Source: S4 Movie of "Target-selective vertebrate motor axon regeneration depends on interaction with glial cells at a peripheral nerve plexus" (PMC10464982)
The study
The authors cut all motor nerves to one pectoral fin of anaesthetised larvae (about 5 days old) with a laser and follow the axons as they regrow. On the way into the fin, axons pass the dorsal plexus, where nerves meet and axons sort between two opposing muscles, the abductor and the adductor.

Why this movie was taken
To compare regrowth with and without Schwann cells (glia). zCrest:GFP (shown in white) labels motor axons that normally go to the abductor; some muscle fibres can also carry this label. Schwann cells express 37A>NTR-tagRFP, so ronidazole kills them; this channel is not shown in the ronidazole part. Title cards introduce the parts: control first, then + ronidazole. A drawing of the fin (orange outline) appears beside the image in the ronidazole part. In the control, the orange arrow marks abductor axons and the pink arrow adductor axons. Maximum projections of 1.5 µm slices, 40x, every 30 min, from about 15 h after the cut; the printed clock (+ hrs) appears to count from the movie's start. Scale not given.

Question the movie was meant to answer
How do regrowing axons behave at and near the dorsal plexus in control and ronidazole-treated larvae, and do the two differ?

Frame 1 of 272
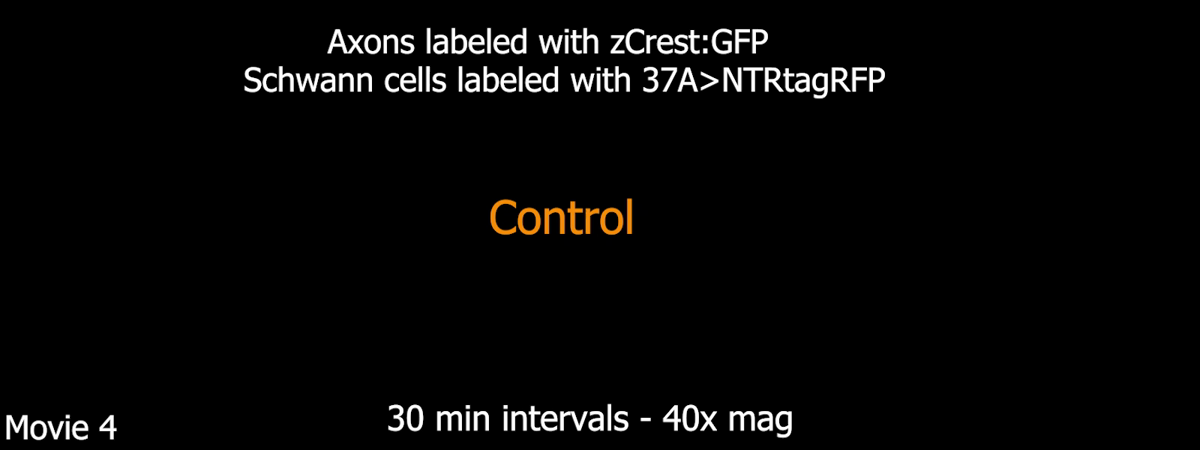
The pectoral fin of a larval zebrafish is moved by two opposing muscles, the abductor and the adductor. Motor neurons in the spinal cord send axons out to the dorsal plexus at the fin base, where nerves meet and axons sort toward one muscle or the other. Schwann cells accompany these nerves. After a cut, the distal axon pieces normally degenerate while the surviving proximal stumps form new growth cones. In other peripheral nerves, Schwann cells help clear the debris and then offer a substrate and cues for regrowth, so they could matter most where an axon must choose a path.

The experiment probes that choice. zCrest:GFP reports motor axons that normally serve the abductor, and 37A>NTR-tagRFP marks the Schwann cells. Nitroreductase turns ronidazole into a toxin inside those cells, so they can be killed while the neurons, which should lack the enzyme, are spared.

No tissue is visible yet: this card only announces the control, in which Schwann cells should be intact. By the background, the larva will be about 15 h past the cut when imaging starts, so I expect stumps preparing to grow or already growing, but this frame cannot show that. Sampling every 30 min should follow growth cone advance, though not their fastest movements.

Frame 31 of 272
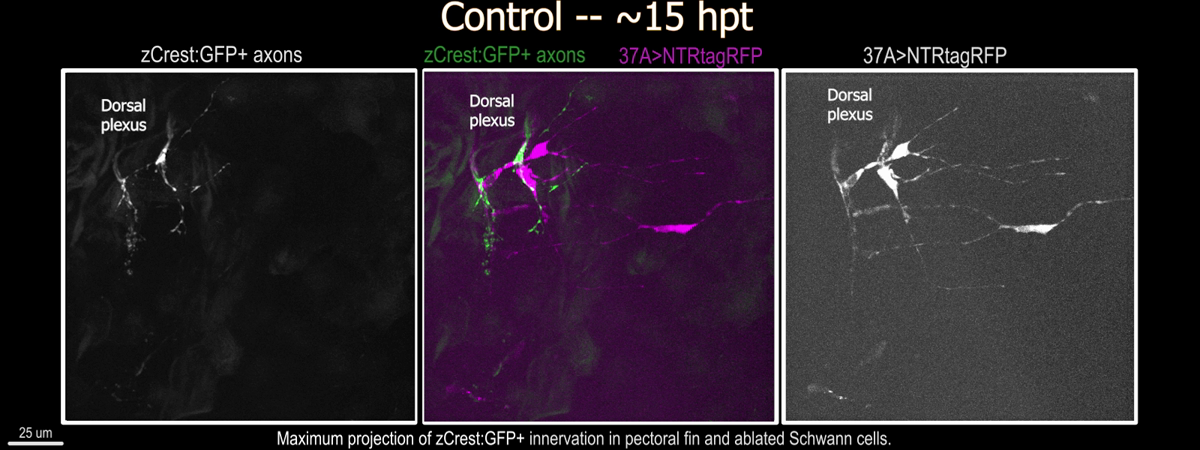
By about 15 h after the cut, the control fin still has a Schwann cell scaffold, while zCrest:GFP axons occupy only its beginning. At the dorsal plexus, NTR-tagRFP marks several plump Schwann cell bodies joined by a thick bridge. Their long, thin processes, with another elongated cell farther out, reach well into the fin where almost no GFP axon is seen. These processes probably trace former nerve paths, kept after the old axons degenerated.

The GFP axons gather at the plexus and send out short branches, some alongside Schwann cells. One ends in a small forked tip, which suggests a growth cone, so regrowth has probably begun, though a single time point cannot show advance. The dotted GFP beyond another branch could be axon swellings or uncleared debris.

The caption says "ablated Schwann cells", but these cells have smooth bodies and long processes, as expected of an untreated control; the wording was probably carried over from the treated part.

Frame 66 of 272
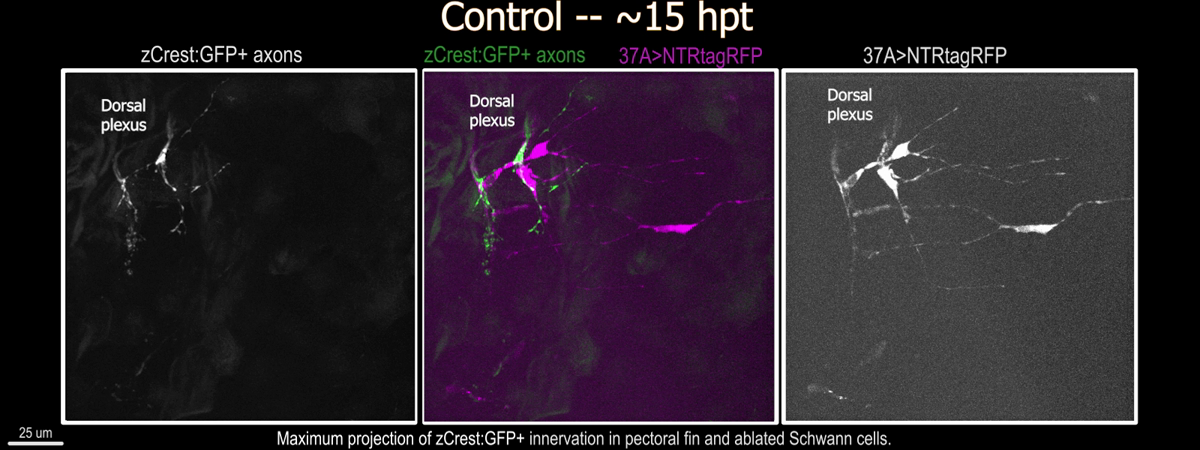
The axons and Schwann cells show no change, down to the finest processes. This looks like one time point held on screen, so the lack of axon advance says nothing about whether the growth cones are stalled.

The held view does sharpen the starting point. One GFP axon overlaps the Schwann cell body below the plexus and its process, and its forked tip lies at or just past the end of that process. If the tip is a growth cone, it may be about to leave its local glial contact, though a projection cannot prove that axon and glia touch. By the 25 µm bar, this tip is only about 30 µm from the plexus, whereas Schwann cell processes reach more than 100 µm into the fin. Most of the glial scaffold therefore has no labelled axon yet. Whether axons later follow it must come from the time-lapse.

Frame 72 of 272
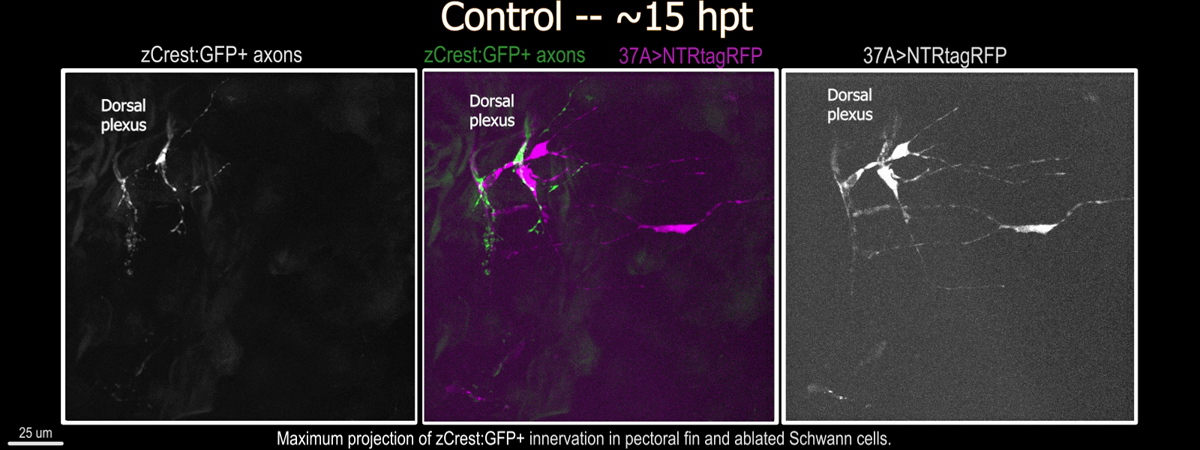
The axons and Schwann cells are still held at the same ~15 h time point: every axon branch, forked tip and glial process keeps its shape and place, so this interval gives no information about growth or stalling.

The unchanged view does bear on the dotted GFP beyond the branch nearest the body. These spots are rounded and separate, some look hollow, and they line up along a faint Schwann cell process. That pattern fits remains of a degenerated axon, perhaps partly engulfed by glia or another phagocyte, somewhat better than swellings on a continuous axon. A thin, dim axon linking the spots cannot be excluded. If they are debris, later time points should show them shrinking or vanishing; if they belong to a regrowing axon, they should join up and extend.

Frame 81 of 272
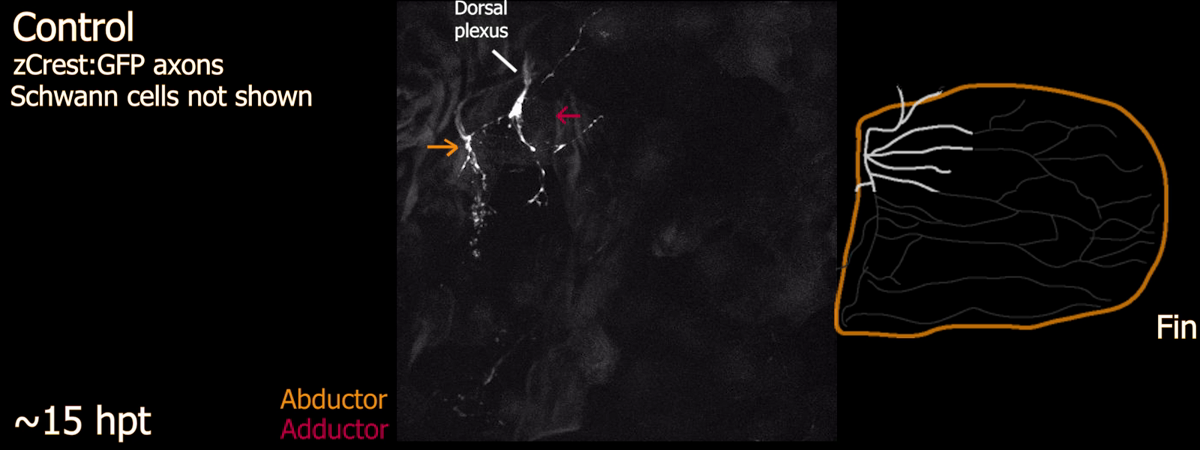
The axons are still at the ~15 h time point, with the same branches and forked tip, so nothing has grown over this interval. The new arrows add the sorting choice. The abductor and adductor lie on opposite faces of the fin, and a projection flattens them together, so the authors' marks supply the side that shape alone cannot.

The abductor arrow marks the branch point nearest the body, from which the dotted GFP trails. If those dots are debris, they lie on a path such axons would normally have used. The adductor arrow points toward the plexus and its forked-tip branch. zCrest:GFP axons normally serve the abductor, so GFP on the adductor side could mean that some regrowing axons are exploring the wrong muscle, or that the label is not fully selective. Whether such branches persist or retract would help distinguish these.

The fin drawing is a map of nerve paths and probably not a measure of regrowth, as its bright branches reach beyond the labelled axons.

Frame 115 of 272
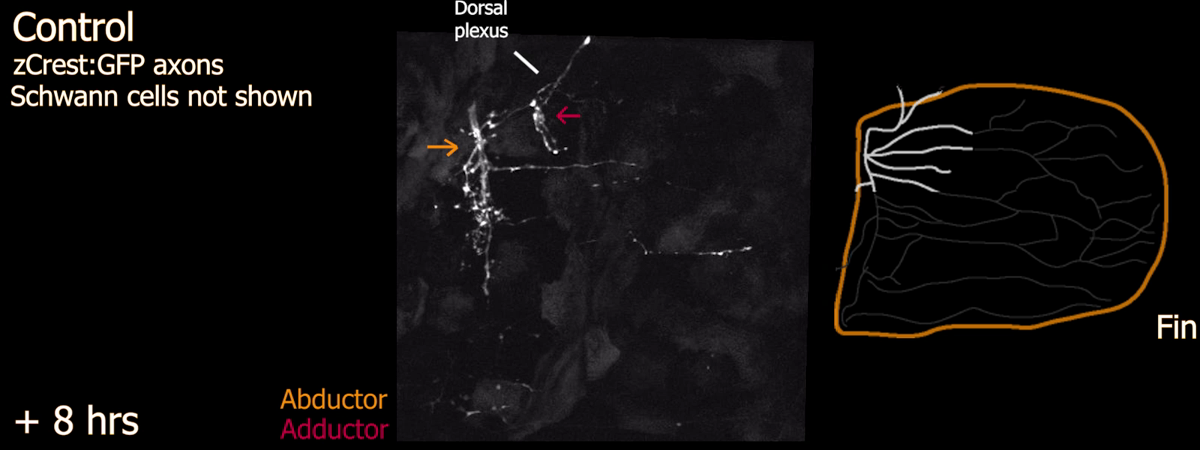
Over these 8 h, the zCrest:GFP axons explore both muscles, but they build a lasting, branched trunk only on the abductor side. There, axons advance along the line of the dotted GFP and, from about +2.5 to +3 h, send a side branch outward close to a straight Schwann cell process seen at 15 h. On the adductor side, the forked-tip branch does grow at first, so that tip was a growth cone. Near its fork it also puts out a very thin process, which runs along the course of a glial process, turns and heads outward by about +2.5 h. This is the origin of the distal axon, which advances roughly 12 µm/h until about +7 h while its link to the plexus fades. The forked ends are withdrawn by +3 h. A longer neighbour with a swollen tip lasts to about +5.5 h, then pulls back, leaving a short stub near the plexus by +8 h.

Retraction after extension fits selective correction of axons on the wrong muscle, probably through local cues that destabilise their cytoskeleton. The surviving distal axon means this correction is incomplete if it lies on that muscle. In another larva of this study, zCrest:GFP axons on the adductor likewise retract behind swollen tips while a few long, thin ones stay. Whether Schwann cells supply the cues needs the treated larvae.

Some hollow spots persist beside the new abductor axon, so the dots were probably debris mixed with regrowth.

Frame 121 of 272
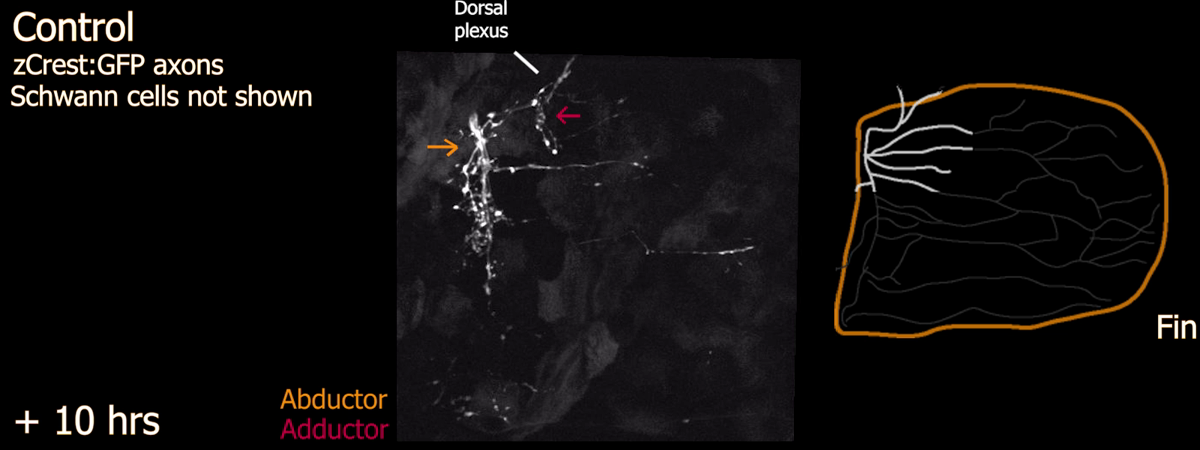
The abductor axons are now holding and elaborating their path more than lengthening it. The trunk tip stays in place over these 2 h and its branch clusters persist. The long side branch adds a short fork at its end by +10 h, probably a growth cone testing new directions rather than an axon making fast progress. The distal axon, which had been advancing, has paused.

On the adductor side, the stub no longer shortens, and its ends stay swollen, as in stalled or retracting axons. Its shaft looks thinner at +9 h and then again shows two beaded strands, but the plexus and the nerve above the abductor trunk dim at the same time, so this probably reflects tissue leaving the imaged volume and not axon loss. By +9 h a very thin zCrest:GFP process is clear beside the stub tip, and it reaches outward by +10 h. It probably arises there, though a projection cannot prove the link or which muscle it lies on.

Correction on the adductor side therefore looks like repeated exploration, not one final withdrawal. Whether this thin process is stabilised or removed is the next test.

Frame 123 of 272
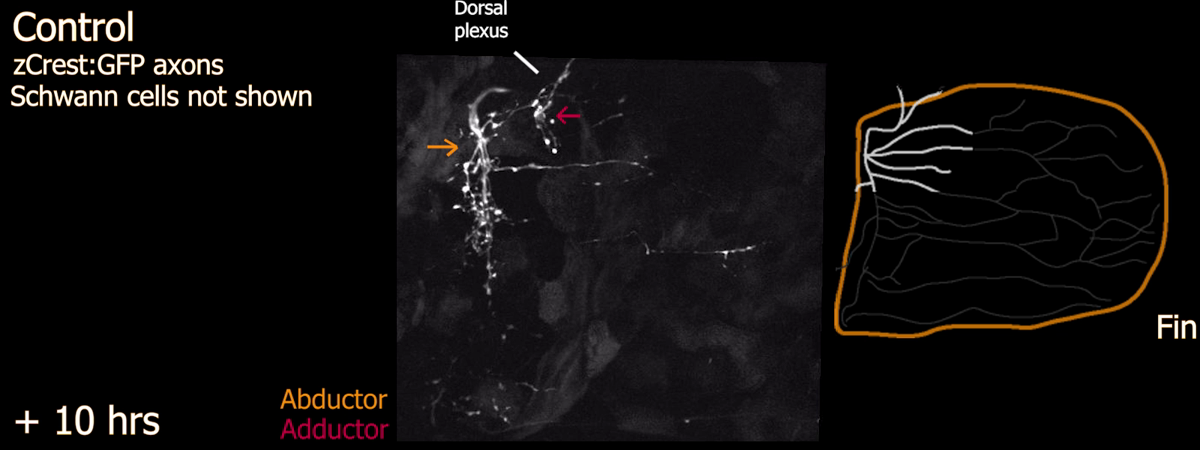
Fine branches are being tested while the main axons hold, over an interval in which the clock stays at +10 h. The distal axon is the most active. A short spur now stands on its shaft about 10 µm behind the leading end, pointing toward a nearby GFP spot, and a faint thread runs slightly past its former bright tip. The spur looks like a new side branch budding behind the growth cone. The axon's pause therefore seems to involve exploration, not inactivity.

The long abductor side branch keeps its fork with almost no advance. On the adductor side, the stub keeps its swollen ends, and the thin process beside it persists, clearer but hardly longer, so its fate is still open.

A smooth, thick arc at the head of the abductor trunk is back in view. It was there from the start and dropped out after about +8 h as the imaged volume shifted, so its return is not new growth. In another larva of this study, the uncut motor nerve curves from the dorsal plexus into the abductor along the same arc, so this is probably the nerve that feeds the trunk.

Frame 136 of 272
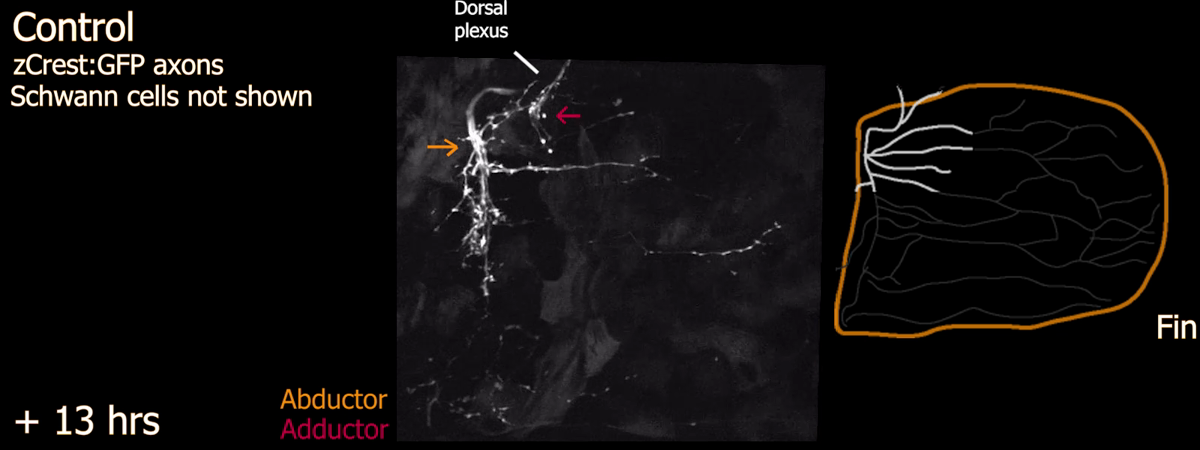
The control axons now mostly hold and strengthen their routes, and one shows how new territory is won. The distal axon resumes its advance after about 3 h of near standstill: from about +11 h fine processes probe beyond its tip, and by +13 h they form a continuous, beaded shaft, about 10 µm longer, that bends away from its earlier straight course. The growth cone has probably turned, with microtubules and cytoplasm consolidating one exploratory path.

The side spur that stood behind its tip is gone by +11 h, so that branch was only a brief trial. Faint, intermittent GFP still marks the proximal stretch that once joined this axon to the forked-tip branch on the adductor side. A fine branch from the abductor trunk points the same way but runs several micrometres to one side, so the trunk is not its evident source. The link is too dim to follow now, but continued growth suggests the axon still has a cell body behind it, as a cut-off fragment would be expected to degenerate.

The long abductor side branch only widens its terminal fork, while the trunk tip holds. On the adductor side, the stub remains short, with thinner shafts and swollen ends, so it has not invaded again. The fine process beyond it persists and lengthens slightly, so correction is incomplete if it lies on that muscle.

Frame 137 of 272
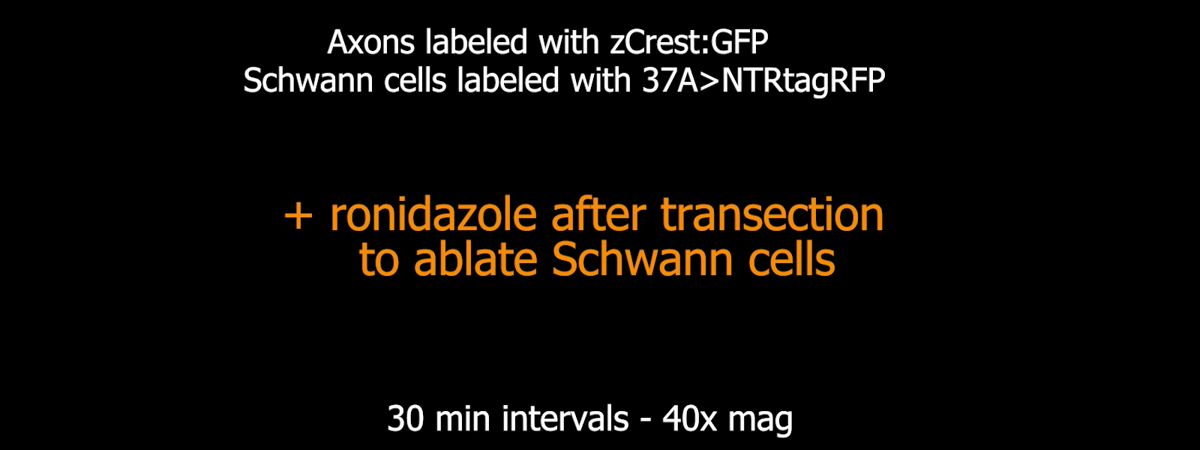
The experiment now removes the glia: this card shows no tissue, but it says ronidazole is given after the nerves are cut. Schwann cells were therefore present at injury and may have begun responding before the drug, made toxic by their nitroreductase, killed them. The test is mainly of regrowth, although loss of glia could also alter debris clearance.

The control gives the comparison: labelled axons left the plexus, built a trunk on the abductor side, and mostly withdrew from the adductor side, apart from one long axon that started there and kept growing. If Schwann cells direct that choice, treated axons should stray at the plexus or keep adductor branches. If they mainly support growth, axons should stall or advance slowly on any route. Similar behaviour would argue that muscle or other tissue supplies the cues. In the lateral line nerve of larvae lacking Schwann cells, cut axons regrow but many leave their normal path (PMC3780720).

Dying Schwann cells could also attract phagocytes, so a defect need not reflect only a lost guide. How complete the ablation is cannot be judged from the card.

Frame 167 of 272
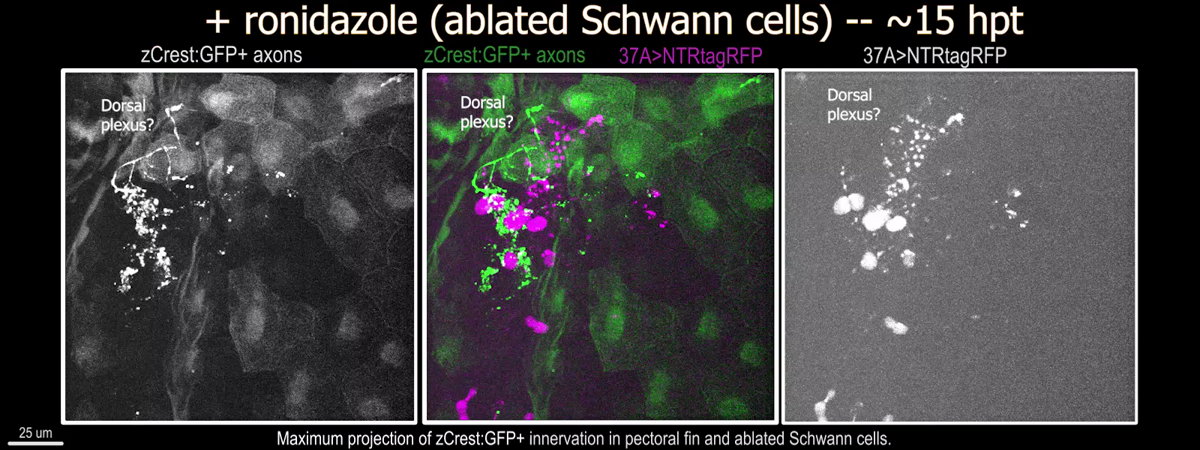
The Schwann cells have broken down, so regrowing axons meet the plexus without the continuous glial scaffold seen in the control. At ~15 h after the cut, NTR-tagRFP fills rounded, isolated bodies and trails of small fragments, and the long processes into the fin are gone. This fits cell death by the nitroreductase-made toxin, with some fragments perhaps already inside phagocytes. One labelled cell far from the plexus keeps a short stalk, so ablation may not be complete everywhere.

Thin, continuous zCrest:GFP axons reach the plexus region, so neurons have survived, and the authors' "Dorsal plexus?" suggests its landmark is hard to place without glia. Beyond, GFP forms a dense cluster of granules among the rounded Schwann cells. These are probably axon debris, but could hide tangled regrowth. There looks to be more than in the control, although this larva is displayed brighter, so part of that difference may not be real. The faint, broad polygonal cells are probably skin, not axons.

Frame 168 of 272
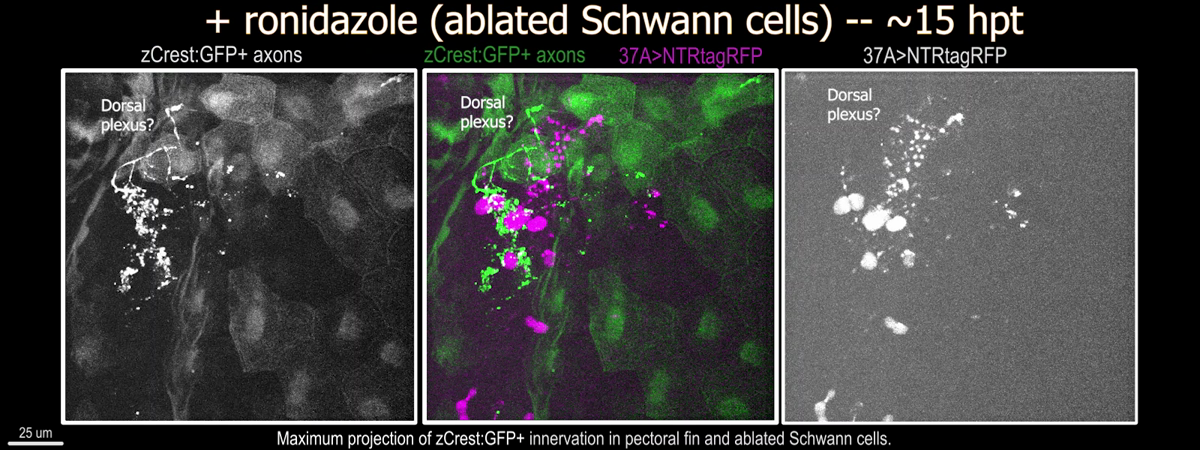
The axons and dying Schwann cells are still at the same ~15 h time point: every thin axon, GFP granule and rounded glial body keeps its place, so this interval says nothing about whether growth has stalled without glia.

The held view does show how the two kinds of remains are arranged. About a quarter of the bright zCrest:GFP granule area coincides with rounded NTR-tagRFP bodies or fragments, and the rest lies beside them. Most of the probable axon debris is therefore not inside dying Schwann cells, while some may be, though a projection cannot settle this. Farther out in the fin, a small group of GFP spots sits next to a cluster of glial fragments, with no continuous axon leading to it. Axon and glia probably broke down there along a shared former nerve path. If the granules are debris, they should shrink or disappear in the time-lapse; any hidden regrowth should emerge as continuous, extending processes.

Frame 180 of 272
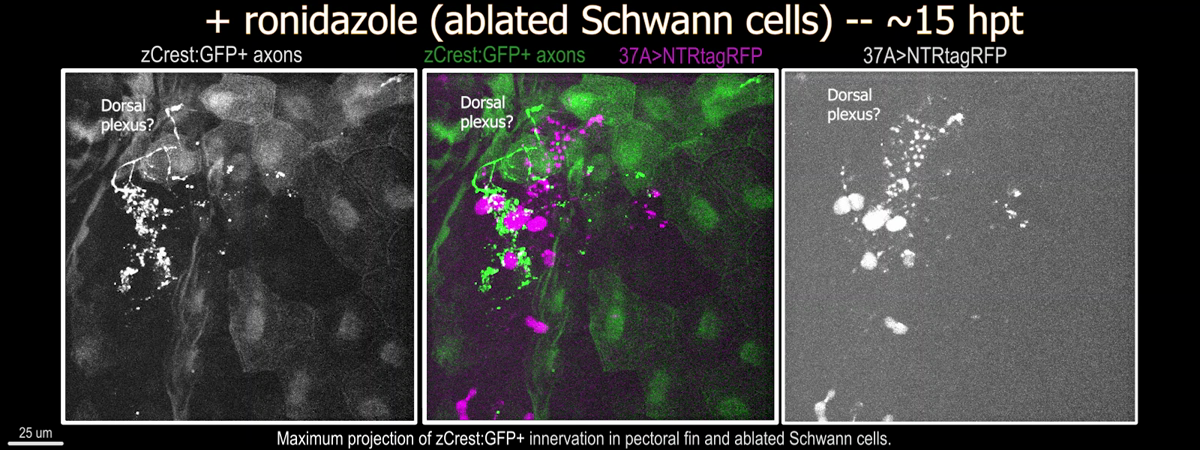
The axons and dying Schwann cells are still held at the ~15 h time point, with every granule, axon and rounded body in place, so nothing can be said yet about growth or stalling without glia.

The held view shows where the two labels coincide. Several zCrest:GFP granules lie over rounded NTR-tagRFP bodies, most clearly in the one nearest the continuous axons and in another farther along the cluster. Some Schwann cells may have engulfed axon debris before they died, as Schwann cells do in other injured nerves, or a phagocyte may have taken up both. A projection could also stack separate objects.

A row of GFP beads joins the two main clumps of granules, which suggests remains of one former nerve path. It could still hide a thin regrowing axon, so the test remains whether these beads disappear or join up and extend.

